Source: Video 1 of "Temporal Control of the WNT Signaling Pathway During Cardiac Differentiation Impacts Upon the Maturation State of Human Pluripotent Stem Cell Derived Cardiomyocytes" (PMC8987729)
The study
The authors turn human pluripotent stem cells (embryonic line H7, induced lines MD1-C16 and 79C1) towards heart muscle cells in a chemically defined medium. WNT signalling is first activated with CHIR-99021, then blocked with two inhibitors (IWP-2 plus IWR-1-endo or XAV939). They compare schedules: "1 + 2 + 2" (1 day CHIR, 2 days medium alone, 2 days inhibitors), "2 + 2" (no rest period) and "2 + 2 + 2".

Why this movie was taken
It is part of the basic description of the living cultures after differentiation. The file has no descriptive caption; from the order in the text it is probably a "1 + 2 + 2" culture, but "2 + 2" is possible. Cell line, inhibitor pair and day of filming are not stated. Single greyscale transmitted-light view (looks like phase contrast), with no fluorescent marker. 372 frames, about 0.04 s apart; the printed clock runs from 0 to 14.81 s. The white scale bar at bottom left has no printed length.

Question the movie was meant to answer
What does the culture look like, and do the cells show any movement over these seconds; if so, where and with what timing?

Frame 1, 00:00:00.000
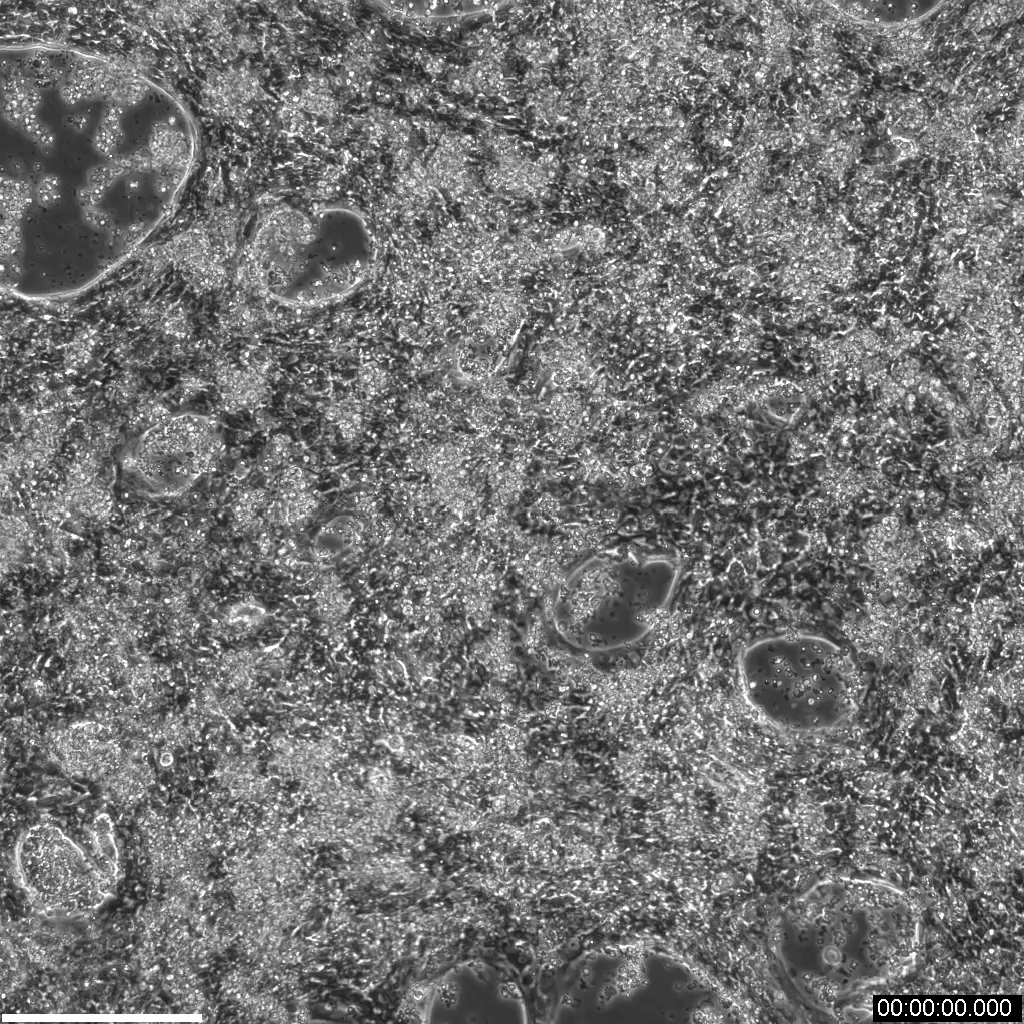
The culture is a dense, multilayered sheet descended from human pluripotent stem cells. In this protocol, CHIR-99021 activates WNT signalling and pushes cells toward mesoderm, and the later WNT block lets cardiac mesoderm go on to form cardiomyocytes. Such cultures usually also contain stromal-like cells. In working cardiomyocytes, a spontaneous action potential opens L-type calcium channels, released calcium lets myosin pull on actin, and calcium is then pumped away so the cell relaxes. Gap junctions can pass the excitation on, so a connected sheet may contract as one. The movie tests whether this sheet moves, and whether its regions move together, over about 15 seconds.

In this frame the sheet is nearly continuous, with granular, thick areas and streaks of what are probably aligned, elongated cells. Rounded gaps interrupt it. Their smooth, curved rims, with streaks running alongside some of them, suggest a tissue under tension that has pulled back from the substrate, although cell death or patchy attachment could also have opened them. Clumps of small round bodies inside the gaps are probably dead or loosely attached cells. Without a marker, cardiomyocytes cannot be told from other cells here, and one still frame cannot show whether the sheet is contracted, relaxed or quiescent.

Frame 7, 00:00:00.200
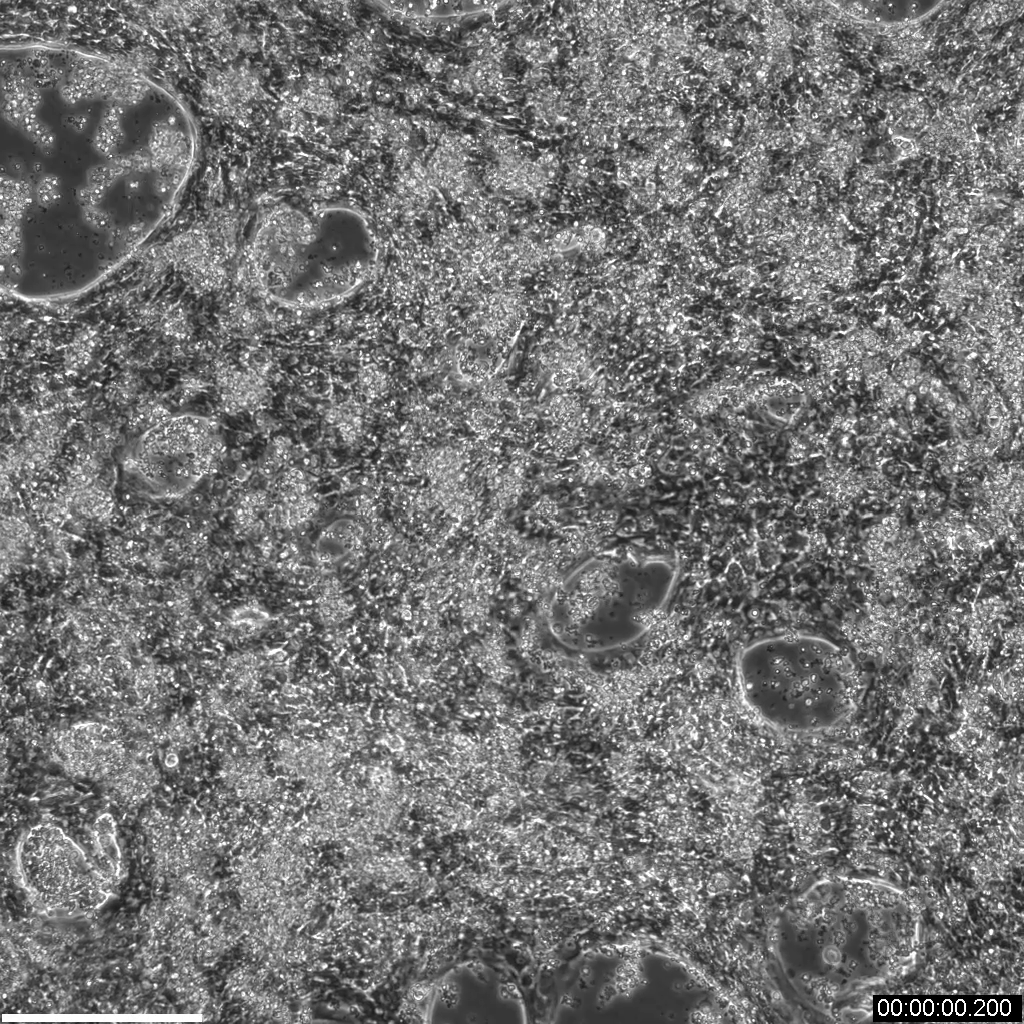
The sheet is contracting, so at least some of its cells are working muscle, and a zone of shortening is travelling through it. At the start the tissue below the central gap is already shortening; by 0.2 s the zone has moved away from the oval gap, toward the gaps on the left. The small ring is drawn down toward this zone and the left-hand gaps move slightly in, while the lower central tissue and the oval gap's near rim are pulled the opposite way, stretching that gap. Opposed movements rule out stage drift, and debris in the largest and lower right gaps stays almost still.

This speed fits a calcium-triggered actomyosin twitch; crawling or slow stromal contraction would take minutes. A moving zone suggests excitation passing from cell to cell, probably through gap junctions. The upper and right margins barely move: the zone may not have reached them, or they may be firmly anchored or passive. Moving rims do not identify the contracting cells, since neighbours can be dragged. The movie opened mid-contraction, so where excitation started cannot be read here.

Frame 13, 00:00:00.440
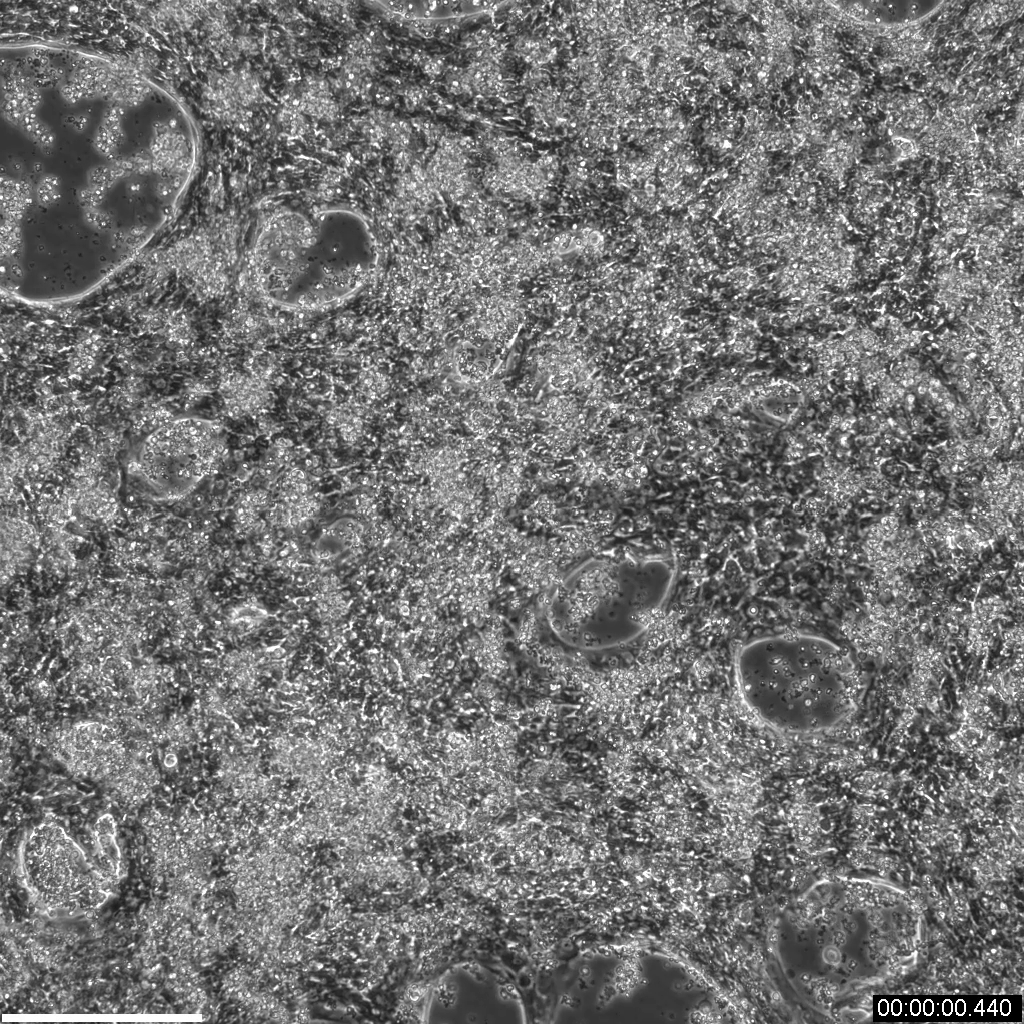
The wave of contraction is spreading away from the lower centre, so different parts of the sheet are now in different phases of the beat. Shortening sweeps through the left-hand gaps and the middle of the sheet, and its front has reached the heart-shaped gap by 0.44 s. The mid-left gap, the heart-shaped gap and the rim of the largest gap are drawn inward, toward the tissue the front is crossing. The small ring, pulled down a moment ago, is now drawn back up: the tissue pulling hardest has moved past it.

Behind the front, the first cells are starting to lengthen again, as expected when calcium begins to fall and cross-bridges detach. The lower central tissue between them and the oval gap is lengthening too, and slides further toward the left; the oval gap's near rim and the bridge beside the central gap follow. Some of this is probably passive stretch of cells that are not contracting now. An ordered front favours conduction from cell to cell over one centre tugging an elastic sheet. The upper right is still nearly motionless, consistent with a front that has not arrived.

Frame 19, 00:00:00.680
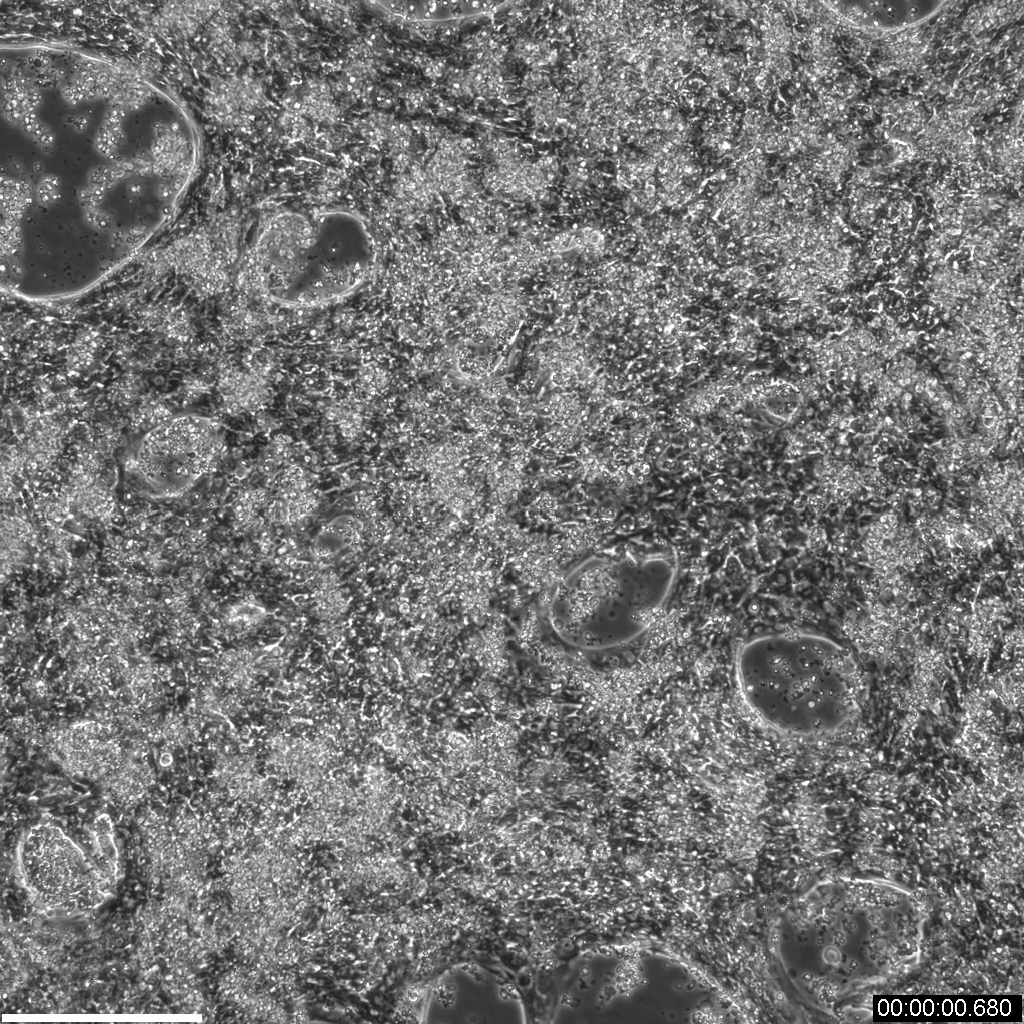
The contraction wave now crosses the upper sheet and turns down the right side, while the left side relaxes behind it. The rim of the largest gap is pulled furthest inward near 0.56 s and is easing back by 0.68 s, and upper right tissue, almost still until now, is drawn in toward the middle. The heart-shaped gap, mid-left gap and looped structure slip back outward. In cardiomyocytes, SERCA and the sodium-calcium exchanger lower cytosolic calcium, cross-bridges detach and stretched tissue recoils; that is the likely cause here, though calcium is not imaged.

On the right, the oval gap's near rim has begun to move outward, and the lower right gap's far rim is drawn toward the margin. Cells on that side are probably starting to pull, helped by slack from the relaxing left. The earlier stillness of the upper right therefore meant late arrival, not firm anchorage or lack of muscle.

Left, then upper, then right is the order expected of excitation conducted around the sheet, although motion can lag excitation by different times in different places. One passage cannot show whether the path repeats.

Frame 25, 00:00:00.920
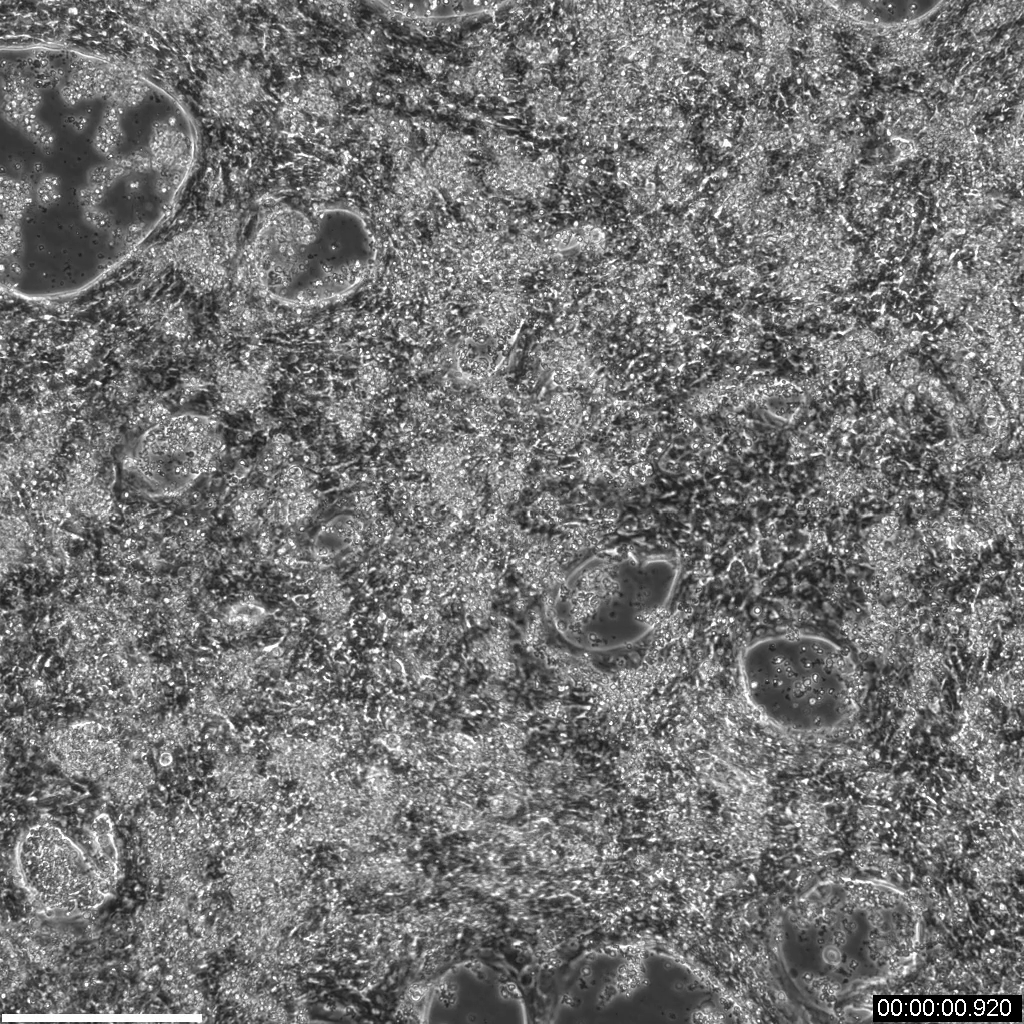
The contraction wave comes down the right side, passes the oval gap at about 0.84 s and re-enters the lower central tissue below the central gap, where shortening was already under way as the movie opened. This is therefore the start of another turn, not a sheet coming to rest. The oval gap's near rim is pulled outward past its position at the start and that gap narrows; the lower right gap narrows too. The lower central tissue swings back toward the right, most abruptly after 0.8 s, so much of this return is active pulling by cells around and below the oval gap. The left and upper regions keep lengthening slowly, which fits relaxation limited by calcium removal.

The wave has thus travelled round the field clockwise, from lower centre through the left, top and right and back, pivoting near the central gap. That path suggests re-entry: excitation circling back into cells that have recovered from their refractory period. A pacemaker outside the view could imitate it if its wave bent around a line of blocked conduction, and one turn cannot decide.

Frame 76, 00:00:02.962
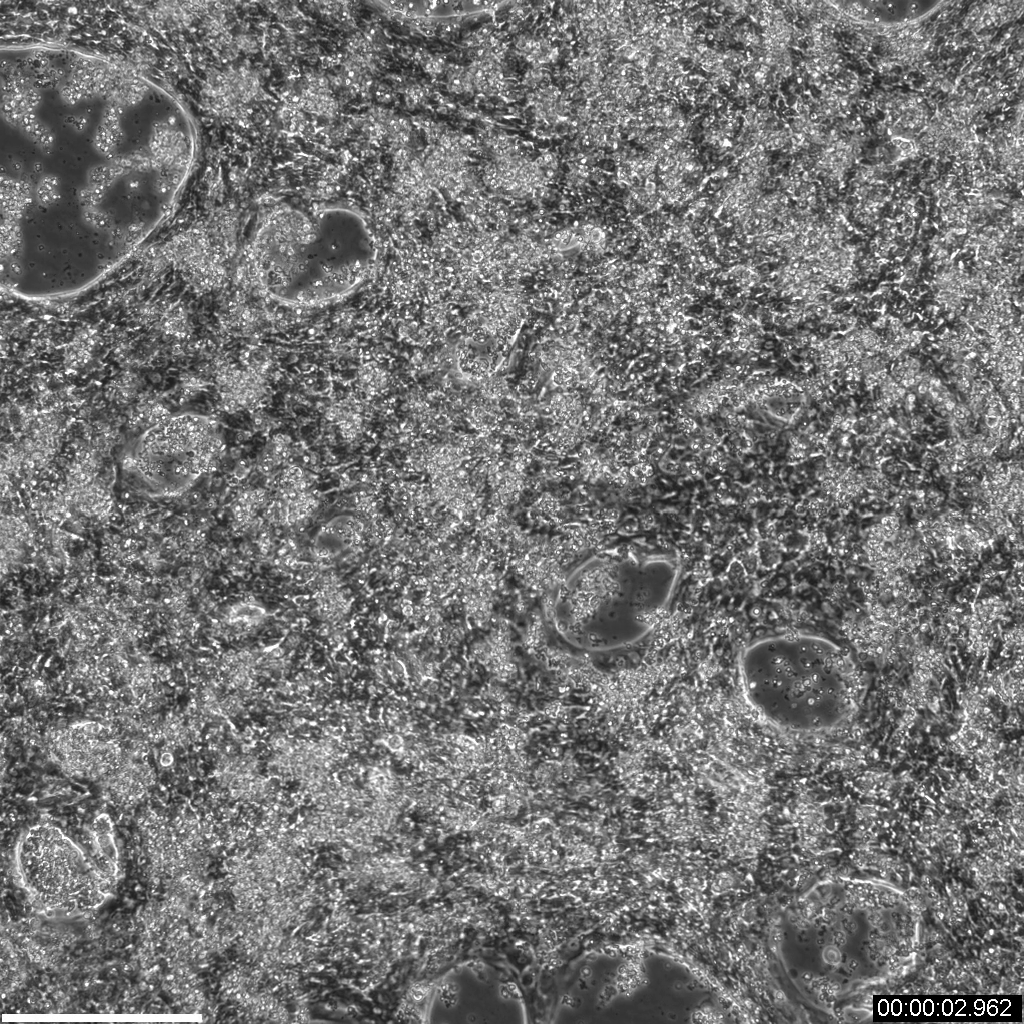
The contraction wave keeps circling, completing two more turns of about 0.98 s along the same path. Each turn passes below the central gap, through the left-hand gaps, across the top, down the right side past the oval gap and back to the lower centre, with no pause between turns: some part of the sheet is always shortening. The tissue at 2.96 s looks like that at the movie's start because the wave is back in nearly the same place, not because the sheet is at rest.

A front that repeatedly runs into its own starting region is what re-entry predicts. The rhythm would then be set by the time needed to travel round the circuit, and need not come from pacemaker cells. Immature cardiomyocytes can also pace themselves, since they typically lack much of the potassium current (IK1) that steadies resting potential, so a source outside the view remains possible.

The oval gap's near rim shows the local effect: pulled toward the lower centre at about 2.06 s, it swings back at about 2.7 s and immediately begins the next cycle. No new tears appear, so attachments hold.

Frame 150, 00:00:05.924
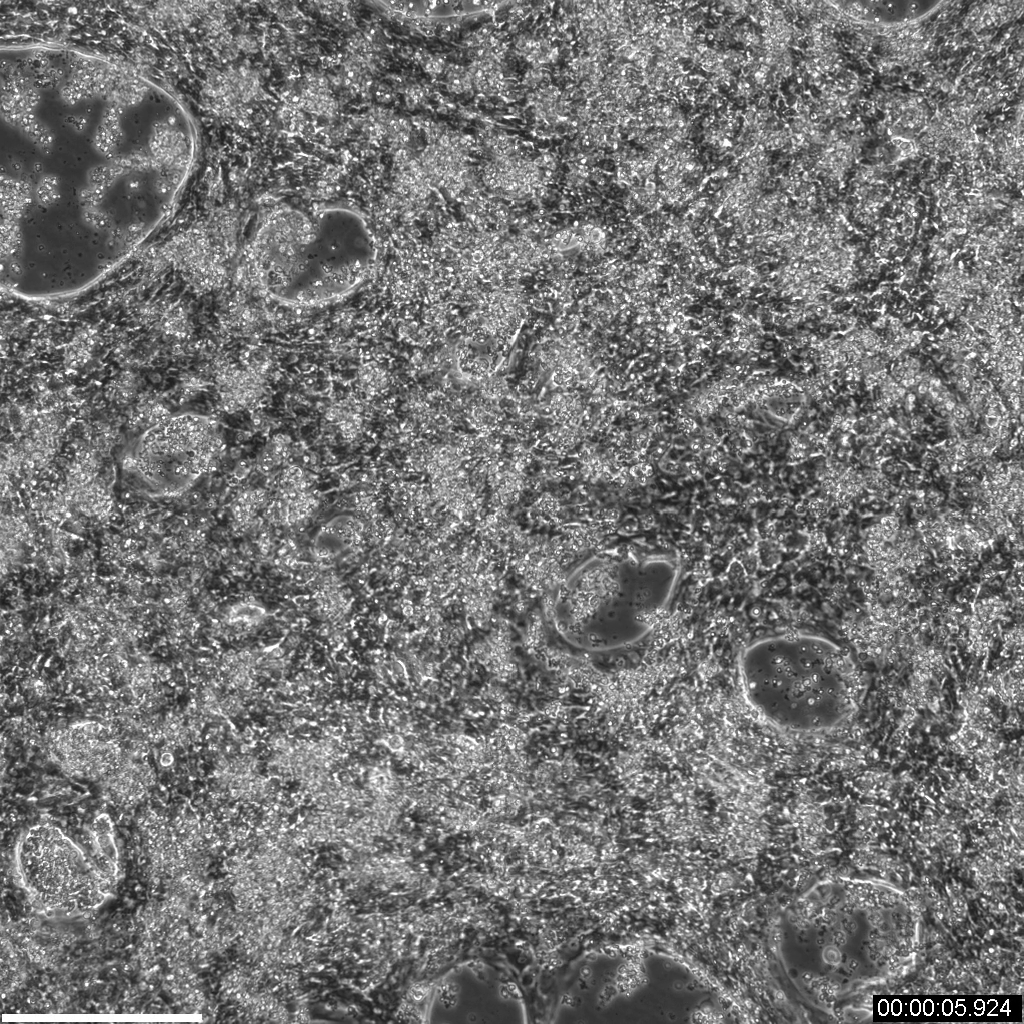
The wave makes three further turns, and the circuit stays fixed: its pivot remains beside the central gap, within about half a gap length of the pointed corner. The oval gap's near rim is pulled toward the lower centre at about 3.06, 4.02 and 5.02 s and swings back about 0.6 s later each time. The intervals are equal within a frame or two, so the rate near 61 per minute is steady.

A fixed pivot is expected if the wave is pinned. In other cardiac cultures, stable rotating waves tend to anchor to small heterogeneities (PMC10604593). Here the central gap, or thick, poorly coupled tissue beside it, could be the anchor, but the coupling is not imaged. Spontaneous rotors have been mapped in sheets of human stem-cell-derived cardiomyocytes seeded at low density (PMC10949974), so this behaviour is plausible for such cells.

Gap outlines at 5.92 s match those at 2.96 s because the two moments fall at the same point of the turn; they show that repeated loading has caused no tearing or detachment, but not that the sheet is relaxed.

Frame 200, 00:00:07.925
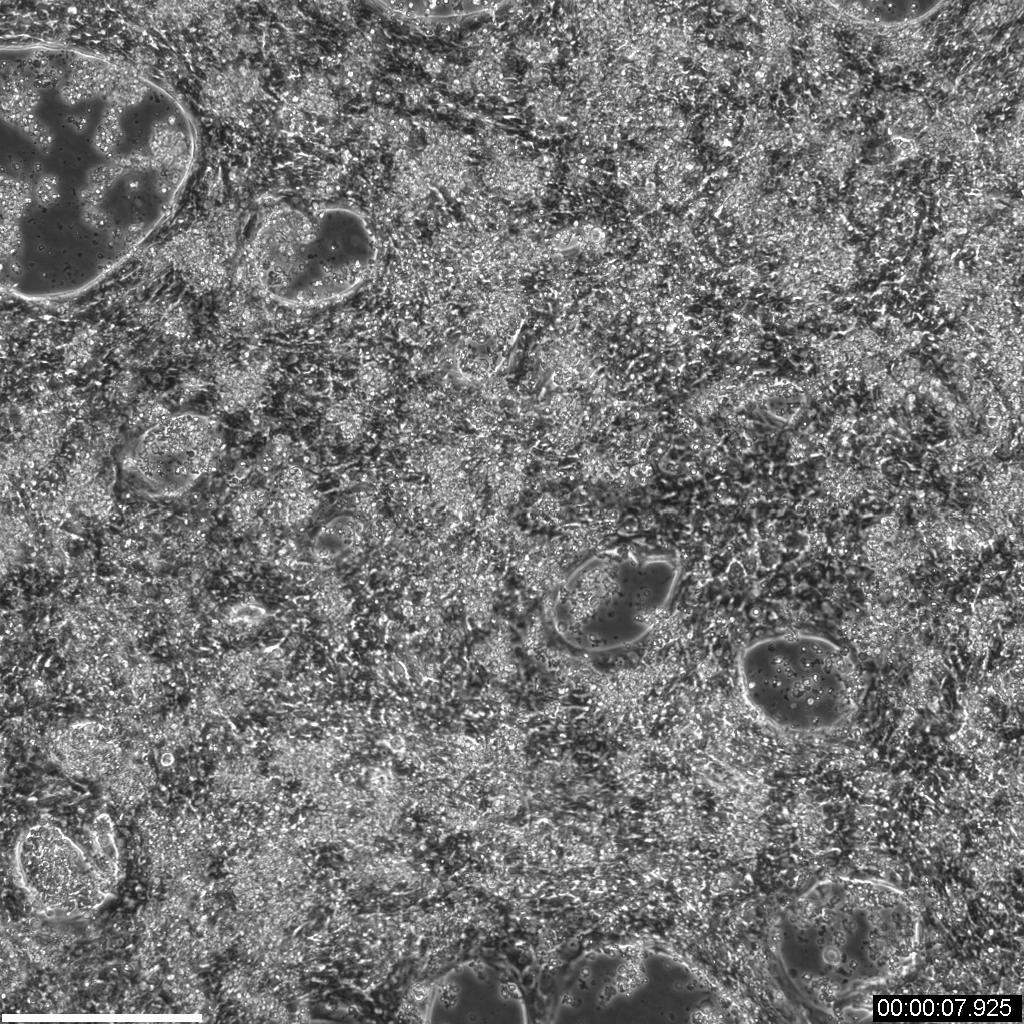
The wave goes round twice more at the same pace, with no visible weakening. The oval gap's near rim is pulled toward the lower centre at about 5.98 and 6.99 s and swings outward at about 6.6 and 7.6 s. It has no resting phase: the outward swing, as the right-hand tissue shortens, leads straight into the next inward pull.

Each patch of tissue still has its own beat. In the strongly moving region left of the lower centre, shortening develops in about 0.2 s, stays above half its peak for roughly half the cycle and then fades slowly. The quick rise suggests that cells within a patch are activated close together as the front passes. The slow fade probably reflects a long action potential and slow calcium removal, both typical of immature cardiomyocytes, together with stretch from neighbours.

This local recovery is what would let the wave return: cells must regain excitability and refill their calcium stores before the front comes back nearly a second later. Neither process is imaged. Gap outlines still match those at 5.92 s, close to the same point of the turn, so attachments hold.

